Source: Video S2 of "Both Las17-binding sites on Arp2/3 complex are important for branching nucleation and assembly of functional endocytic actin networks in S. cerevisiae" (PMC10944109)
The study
Las17, the budding yeast WASP, can bind Arp2/3 complex at two sites, one on Arp3 and one spanning Arp2 and ARPC1. The authors designed mutations at each site and test them with purified proteins and at endocytic sites in living cells.

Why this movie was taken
It compares living Saccharomyces cerevisiae with wild-type complex or Arp2-ARPC1 site mutants. Top row: WT, Arp2 V142A/Y146A, ARPC1 F183A/K165D (so labelled; the paper writes K185D). Bottom row: ARPC1 W142A/V144A and Arp2-CA, in which the CA segment of N-WASP is fused to Arp2. Mutant subunits replace the wild-type one. Green: mNeonGreen-Las17. Magenta: Abp1-TagRFP-T, an actin filament-binding protein that marks endocytic actin. Overlap looks white. Widefield fluorescence, focused on the equatorial plane. Each panel has a clock, running from 0 to about 30 s; the methods state 75 s of imaging, so the clock may not match real time. Scale bar 2 µm.

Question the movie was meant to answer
How do Las17 and Abp1 signals behave over time and position in each mutant, compared with wild type?

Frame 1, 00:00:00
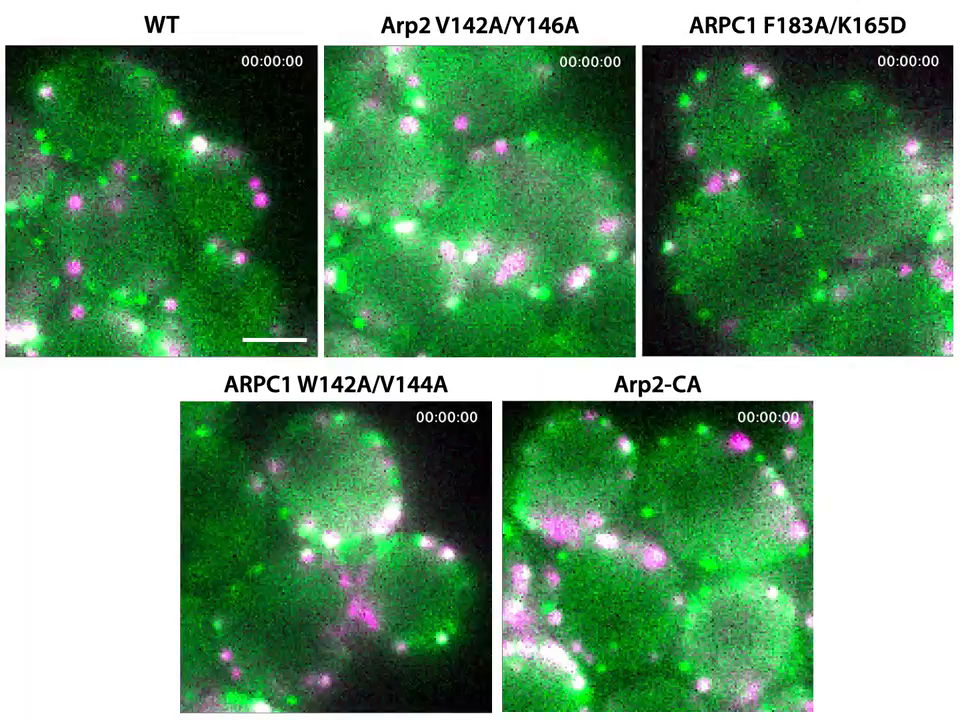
Each cell is running many rounds of clathrin-mediated endocytosis at its cortex. In wild-type budding yeast, Las17 gathers at a coated membrane site for tens of seconds, then helps switch on Arp2/3 complex. The branched actin that follows recruits Abp1 and drives the membrane inward against turgor. Most Las17 stays near the plasma membrane, although a small part of N-terminally tagged Las17, as used here, can leave with the actin [PMC6908435], while Abp1 moves in with the vesicle and disappears as the actin disassembles. WASP proteins activate Arp2/3 by delivering actin monomers and favouring its active shape, using sites on Arp3 and Arp2-ARPC1 [PMC8810855]. The mutants test what the second site contributes; in Arp2-CA, the fused CA segment may occupy a binding site or alter activation.

Sites are unsynchronised, so this frame catches several stages at once. Wild-type cells carry Las17-only spots, probably sites before actin assembly, spots with both proteins, and Abp1-only spots, probably late sites. All four mutants also have Abp1 patches, so none has lost endocytic actin assembly outright. Broader Abp1 patches lie near cell contacts in Arp2 V142A/Y146A, ARPC1 W142A/V144A and Arp2-CA. They could be enlarged actin networks, or crowded sites at a bud or neck blurred together in widefield; wild type also has one broad bright patch where cells crowd together, so breadth alone is no mutant trait. One frame cannot reveal lifetimes or inward movement.

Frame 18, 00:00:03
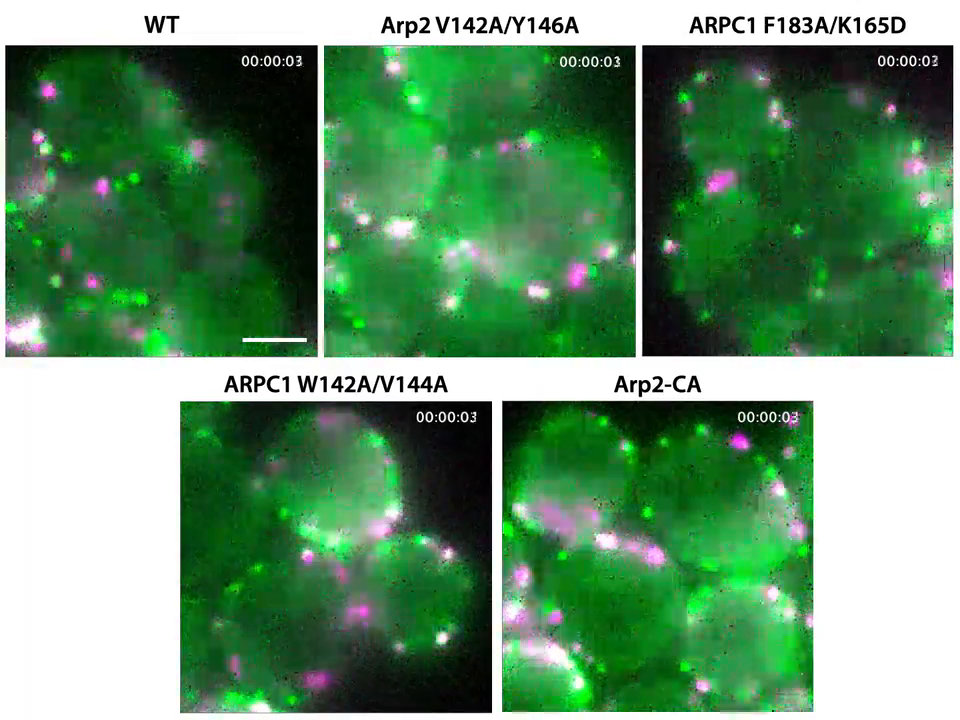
Wild-type sites are passing through the late steps of endocytosis one after another. In the cell at the colony edge, two neighbouring Abp1-only patches become one: one fades or they merge. The remaining patch leaves the cortex, travels about a micrometre into the cytoplasm within roughly two clock seconds and dims there, as expected for a vesicle being carried inward while its actin coat disassembles. Two sites lower on that cell lose their remaining Las17, then their Abp1. Elsewhere, a site carrying both proteins becomes mostly Abp1, while a Las17-only site on the left gains Abp1, suggesting that branched actin assembly has begun there.

Turnover differs among the mutants. Several Abp1 patches disappear in Arp2 V142A/Y146A, and some sites change composition in ARPC1 F183A/K165D. Many sites in ARPC1 W142A/V144A, and especially Arp2-CA, keep their actin and stay in place. Slower internalisation or disassembly could explain this, but the interval is too short to measure lifetimes, and overlapping sites could look persistent. If the clock is compressed, these steps are slower than they appear.

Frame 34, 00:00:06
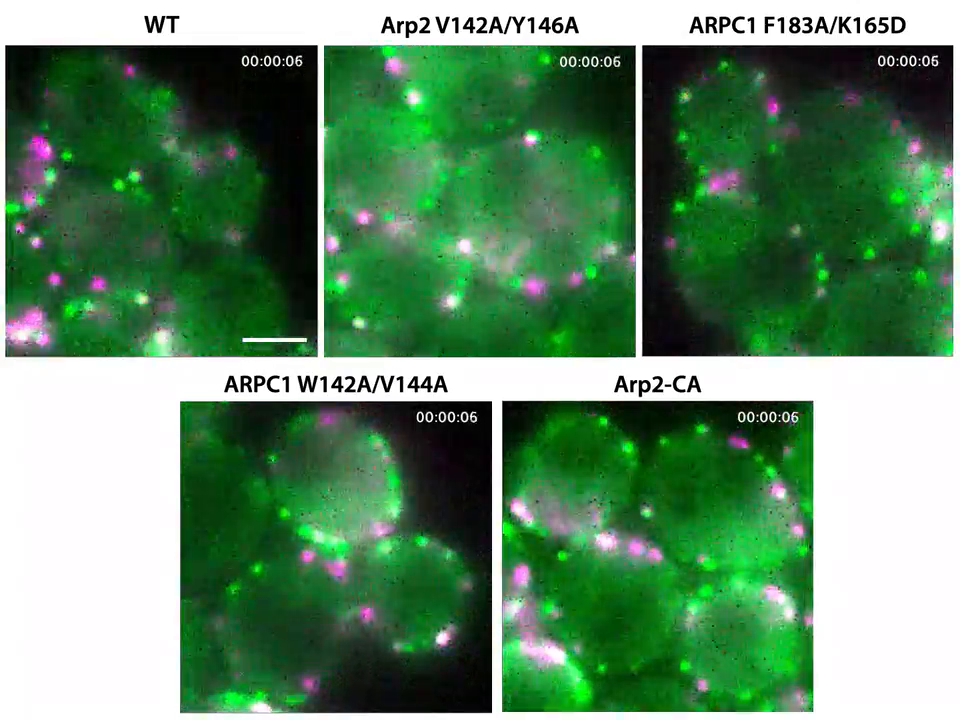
Wild-type cells show both ends of the actin phase side by side. Next to a pair of Las17-only sites, an Abp1 patch shifts, dims and vanishes, consistent with a vesicle shedding its actin. One of the pair then gains Abp1 while its neighbour stays Las17-only. A site in the lower Las17 cluster does the same, so Arp2/3 activation is probably timed locally at each site. In the edge cell, the internalised patch finishes fading.

Arp2 V142A/Y146A also completes these transitions: two Las17 sites acquire Abp1, another becomes mostly Abp1, and the broad patch beside a cell contact largely disperses. This mutant complex can therefore still start and clear actin.

ARPC1 F183A/K165D keeps one large Abp1 patch throughout, while a cortical site loses Las17 and then dims. ARPC1 W142A/V144A turns over more than my last note implied, though one two-protein site persists. In Arp2-CA, several cortical patches remain, but the broad signal breaks into separate spots, favouring crowded sites over one enlarged network.

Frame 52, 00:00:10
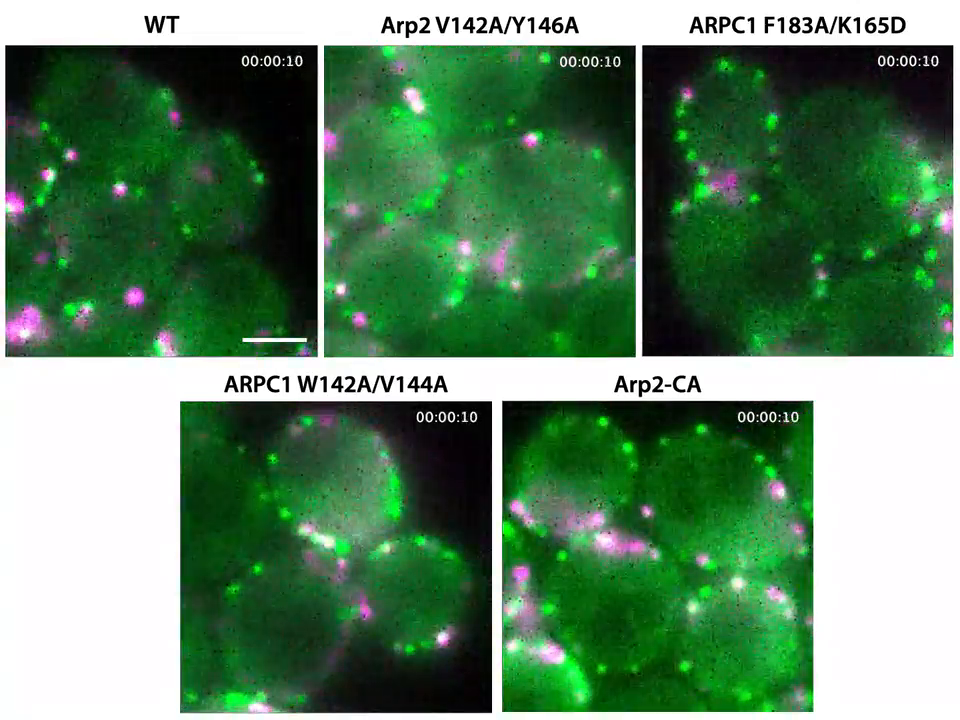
Wild-type cells complete the actin cycle site by site. In the pair from my last note, the site that had gained Abp1 first loses Las17, then its Abp1; its Las17-only neighbour acquires Abp1 just as that patch fades. This strengthens the case for local timing of Arp2/3 activation. A lower site carrying both proteins becomes Abp1-only, consistent with actin detaching from the Las17 zone as the vesicle moves inward. Two older Abp1 patches disappear.

Arp2 V142A/Y146A also takes a peripheral site from both proteins to mostly Abp1. Near a cell contact, however, it forms an elongated Abp1 streak that later shortens and dims: perhaps a stretched actin network, or moving patches blurred together.

ARPC1 F183A/K165D keeps its large patch, now more diffuse among Las17 sites, while ARPC1 W142A/V144A retains its two-protein site. Arp2-CA still holds several actin-bearing sites in place, but one shifts from both proteins to mostly Abp1, so fused CA does not block that step everywhere.

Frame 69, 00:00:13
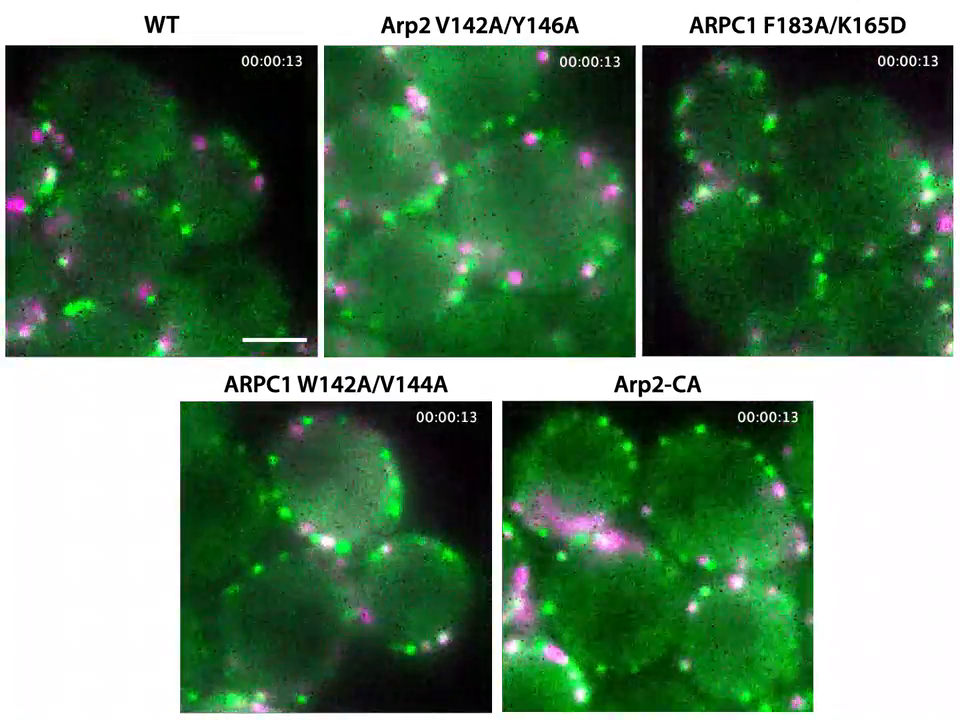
Wild-type sites now run almost the whole actin phase within one interval. In the edge cell, a Las17-only site gains Abp1, holds both proteins, then becomes mostly Abp1. In the colony's interior, a two-protein site loses Las17, stays Abp1-only, then vanishes while its Las17-only neighbour persists. This fits local Arp2/3 activation followed by actin separating from Las17 and disassembling.

Arp2 V142A/Y146A still starts actin assembly readily: three Las17 sites along the large cell's edge acquire Abp1, two of them becoming mostly Abp1, and the earlier streak breaks up. One patch near the upper cell contact stays bright throughout.

In ARPC1 F183A/K165D, the large Abp1 patch finally disperses, so it was not permanently stalled, and several Las17 sites on the opposite edge gain Abp1. ARPC1 W142A/V144A and Arp2-CA retain stationary two-protein sites, suggesting slower progression, although one Arp2-CA site loses most of its Abp1. The signal at the Arp2-CA cell contact blurs again, so individual lifetimes there remain unreadable.

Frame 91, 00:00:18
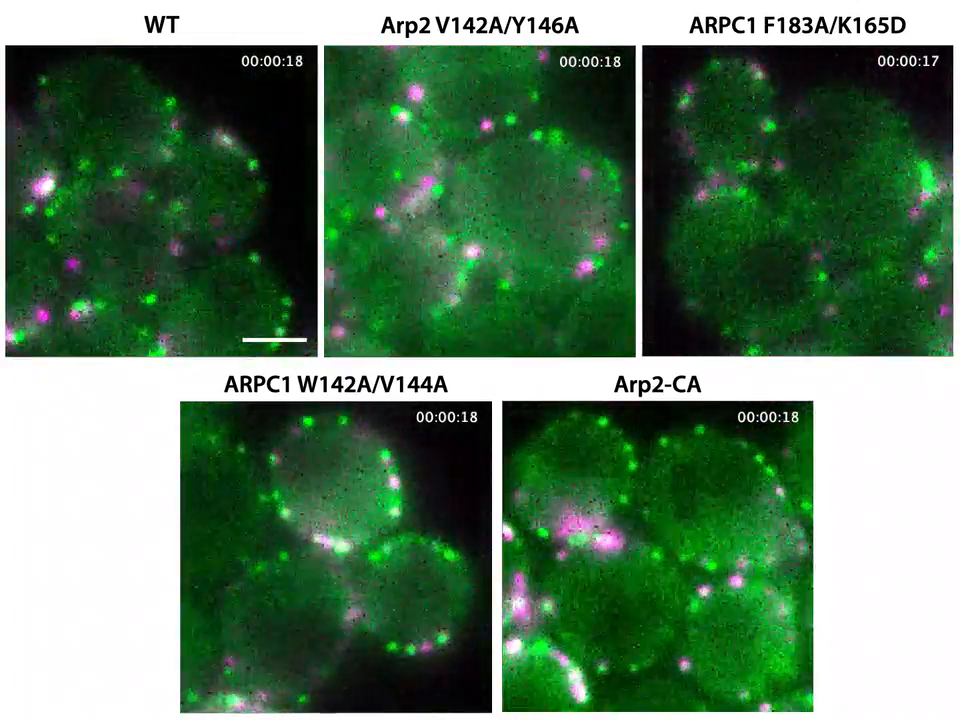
Wild-type cells finish one round of actin assembly and start another. In the edge cell, two Abp1-rich patches fade, one after shifting away from its starting position, while a nearby Las17 site gains Abp1 and holds both proteins. The lower elongated Las17 cluster also gains Abp1. A two-protein site in the interior becomes Abp1-only, then dims, and Las17-only sites appear along the lower cell's edge, probably preparing for later rounds.

Arp2 V142A/Y146A clears several Abp1 patches, while its Las17-rich arc at a cell contact gains Abp1 and becomes mostly Abp1. In ARPC1 F183A/K165D, the two-protein site where its cells meet loses most of its Las17 and becomes Abp1-rich beside a row of remaining Las17, so hand-off works there, and several sites around the smaller cell gain Abp1.

In ARPC1 W142A/V144A, a row of Las17 sites gains Abp1 without obvious inward movement. Its long-lived two-protein site now looks mostly Las17, either losing actin before Las17 or being overlaid by a newer site. In Arp2-CA, neighbouring sites fill into a two-protein band hugging the cortex, consistent with delayed separation of actin from Las17, though crowding could blur separate rounds.

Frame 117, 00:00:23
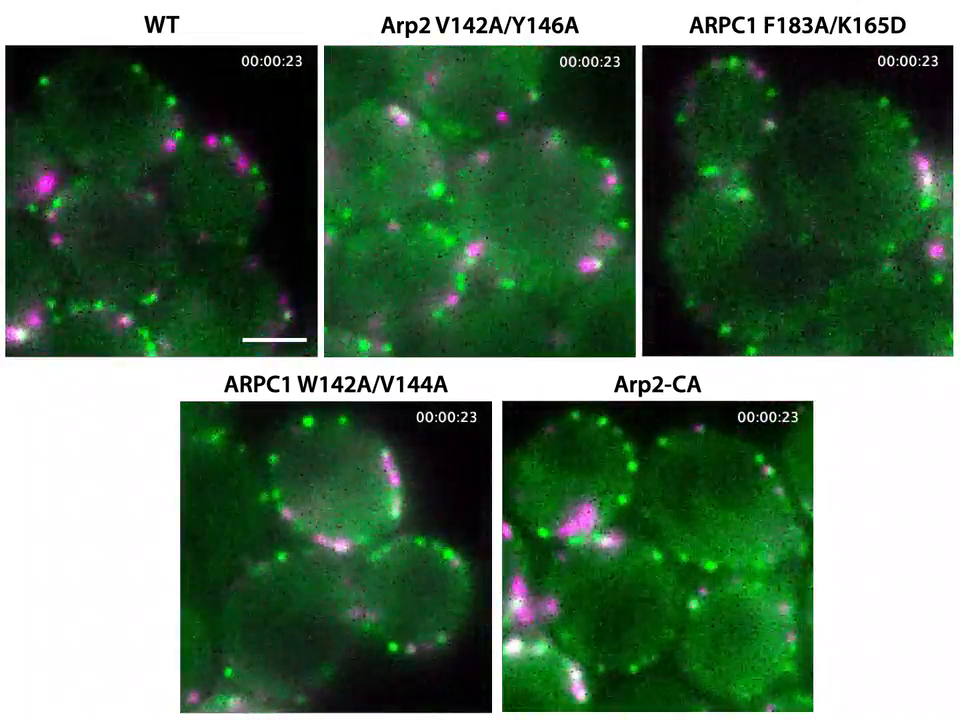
Wild-type cells move a whole row of sites through the actin phase, each on its own schedule. In the edge cell, the two-protein site loses Las17 and becomes a bright Abp1 patch, then shrinks, while its Las17 neighbour gains Abp1 and follows. Along the lower cell, the Las17 sites I took to be preparing do acquire Abp1, lose Las17 and dim in turn. Where two cells meet, a site briefly holds both proteins before its Abp1 separates from Las17 toward the cell interior, the clearest sign yet of inward movement.

Arp2 V142A/Y146A disperses its Abp1 at the contact arc, but one two-protein site persists throughout. In ARPC1 F183A/K165D, the Las17 cluster at the far edge gains Abp1 and becomes Abp1-rich at one end while Las17 remains at the other, so it probably holds several sites.

ARPC1 W142A/V144A extends Abp1 into a band along the cortex without visible internalisation. Arp2-CA retains two-protein ends of its band, yet clears other Abp1 patches. One of these, an isolated site, had kept Abp1 for about 13 clock seconds, against four or five at the single wild-type sites here, so slow progression there is not a product of crowding.

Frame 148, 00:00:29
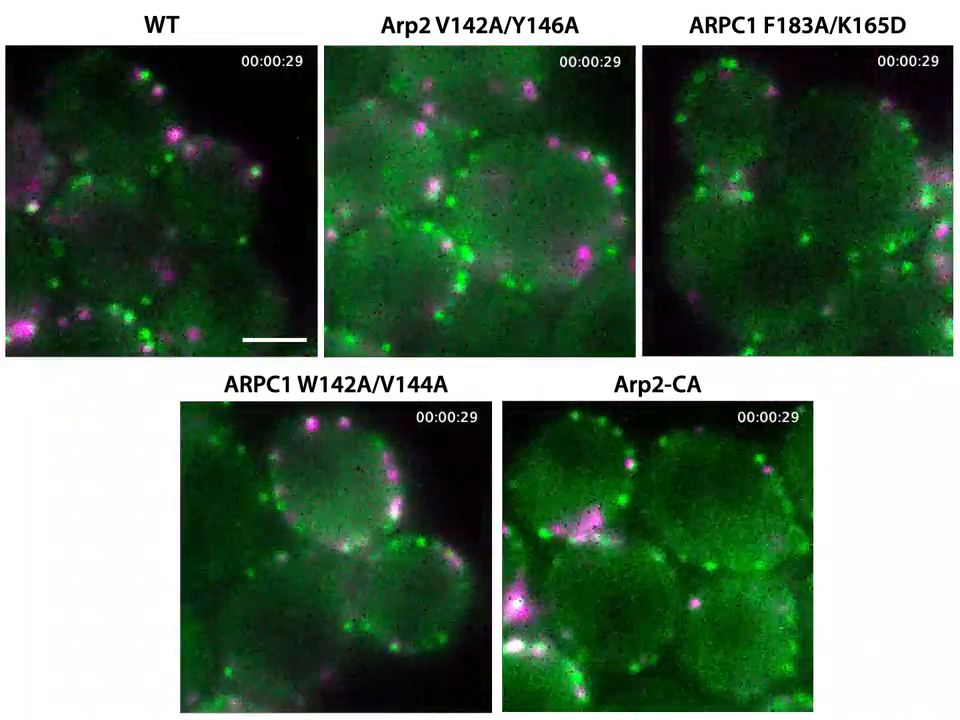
Wild-type cells again complete the hand-off from Las17 to actin and then vesicle release. Beside the edge cell, a Las17-only site waits, acquires Abp1, then becomes mostly Abp1. At the lower cell's edge, a two-protein site loses Las17; its Abp1 patch then moves about half a micrometre off the cortex, dims and vanishes, as expected for a vesicle shedding its actin.

In ARPC1 W142A/V144A, two Las17 sites at the cell's far pole, which had waited about 13 and 15 clock seconds, gain Abp1 about two seconds apart and become mostly Abp1, but the patches stay at the cortex. The lower Abp1 band disperses while the side band persists, so actin can clear but internalisation may lag.

Arp2 V142A/Y146A starts new actin patches and shifts its persistent two-protein site toward Abp1. ARPC1 F183A/K165D loses much of its bright edge Abp1 while Las17 remains.

Arp2-CA starts actin at a Las17 site that had waited more than ten clock seconds and brings another to mostly Abp1, yet keeps its two-protein band and broad contact signal. These isolated sites suggest delayed actin onset; crowding prevents measuring lifetimes only at the contact.

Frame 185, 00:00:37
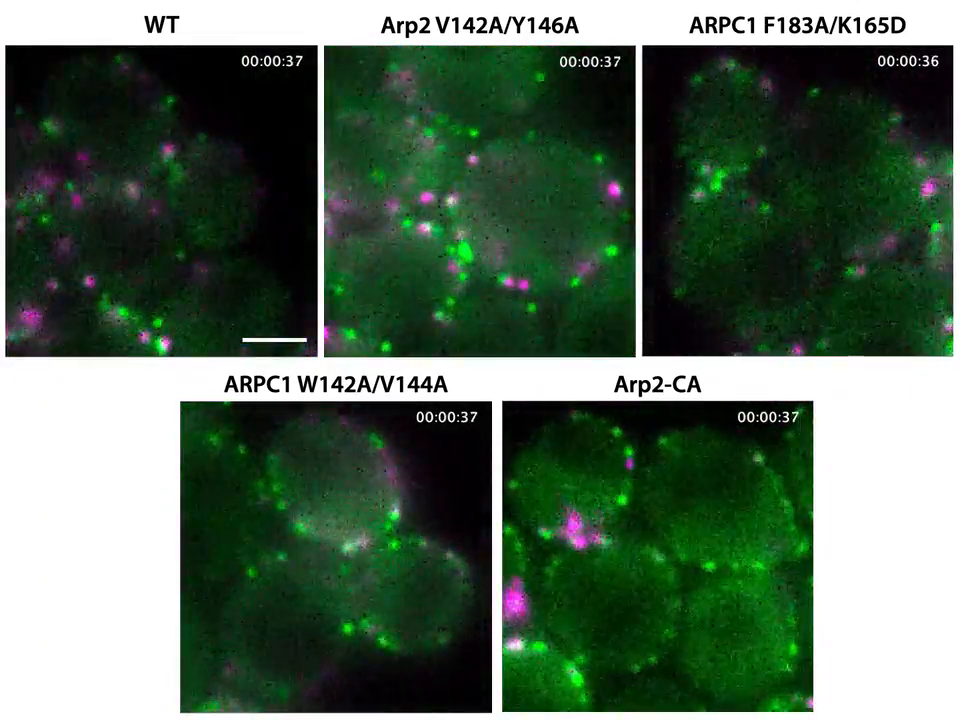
Wild-type cells finish the wave along the colony edge. The two-protein site there becomes Abp1-only and fades, as do its Abp1-rich neighbours, leaving that cortex almost clear, while new Las17 spots appear nearby. In the interior, a Las17-only site gains Abp1, so rounds keep starting.

ARPC1 W142A/V144A clears both pole patches, about two clock seconds apart. Each has carried Abp1 for about 8.5 clock seconds, roughly twice as long as the wild-type sites followed so far, and they dim in place, moving less than a tenth of a micrometre, unlike the wild-type patch that left the cortex. The side band I called persistent also largely disperses, leaving Las17 at its end. Disassembly therefore occurs, but late; inefficient internalisation may be the weaker step, though short movements could escape widefield.

Arp2 V142A/Y146A carries two adjacent Las17 sites to mostly Abp1. ARPC1 F183A/K165D sites gain Abp1, then fade.

In Arp2-CA, an isolated Abp1 patch vanishes after about 11 clock seconds, and most of the two-protein band loses Abp1 but keeps Las17: either actin clears first or new Las17 arrives. The broad contact signal contracts into compact patches, again suggesting crowding.

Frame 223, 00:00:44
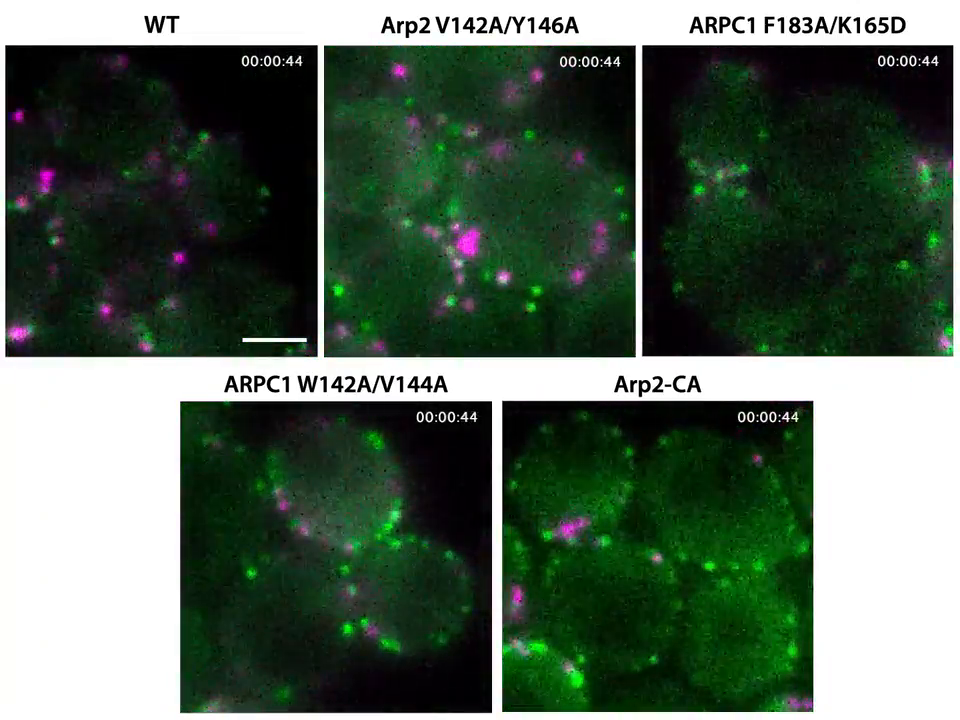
Wild-type cells again fire waiting sites on individual schedules. A lone Las17 site where the edge and lower cells meet stays actin-free for most of the interval, then acquires Abp1 and quickly becomes Abp1-only. In the crowded Las17 row along the lower cell, sites gain Abp1 early, pass through both-protein and Abp1-rich states, and largely clear.

Arp2 V142A/Y146A switches its bright Las17 cluster at the cell contact to both proteins, then to a large Abp1 mass beside the original Las17 position. Actin therefore separates from Las17 here, though several sites may be blurred together.

ARPC1 W142A/V144A takes Las17 sites along the upper cell's contact edge to mostly Abp1; they remain at the cortex, still consistent with weak internalisation. In Arp2-CA, one cortical site shifts slowly from both proteins to mostly Abp1 without leaving its place, while another gains Abp1. ARPC1 F183A/K165D dims overall, with only weak Abp1 joining its Las17 cluster; bleaching may contribute.

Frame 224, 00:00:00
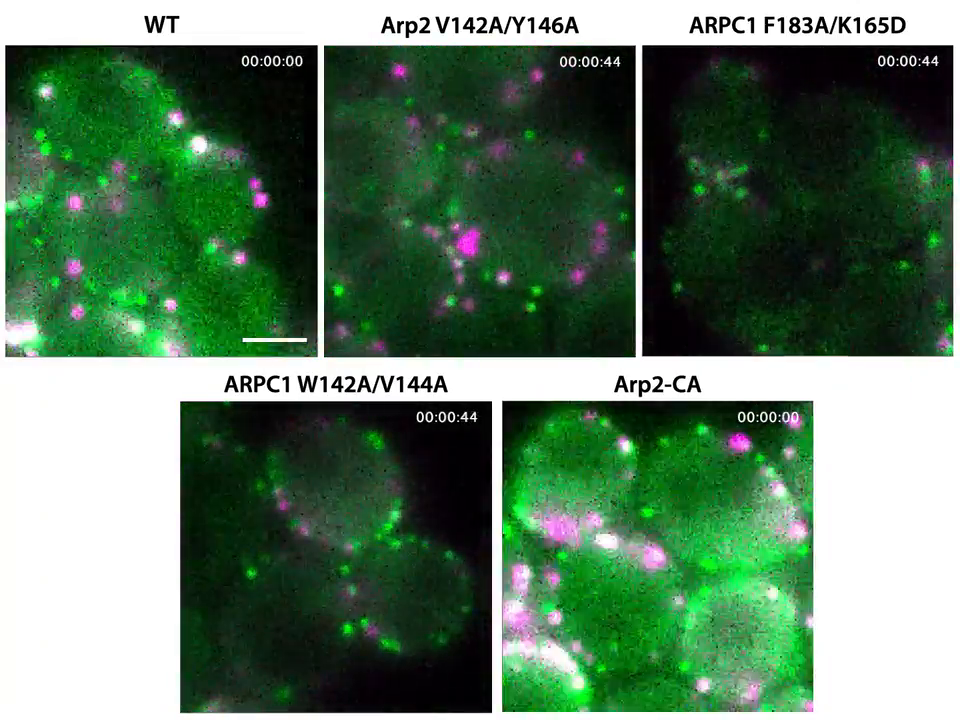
No new biology happens here: the wild-type and Arp2-CA recordings have looped back to their first frame, while the other three are still at the end of their first pass. The sudden return of bright Las17 and Abp1 is therefore not a burst of endocytosis.

The restart does put start and end side by side. In wild type, the bright two-protein and Abp1 sites along the colony edge at the start have gone by the end, with only small Las17 spots nearby, so that cortex turned over fully. In Arp2-CA, the actin-bearing row along the right-hand cell and most of the lower-left band also lost Abp1 by the end, so few of its sites stay stalled throughout. Abp1 occupies the upper-left contact at both times, probably through repeated rounds in a crowded zone.

Both strains also end with dimmer cytoplasm, which strengthens photobleaching as the explanation for the fading in ARPC1 F183A/K165D and cautions against reading late, weak Abp1 as less actin.

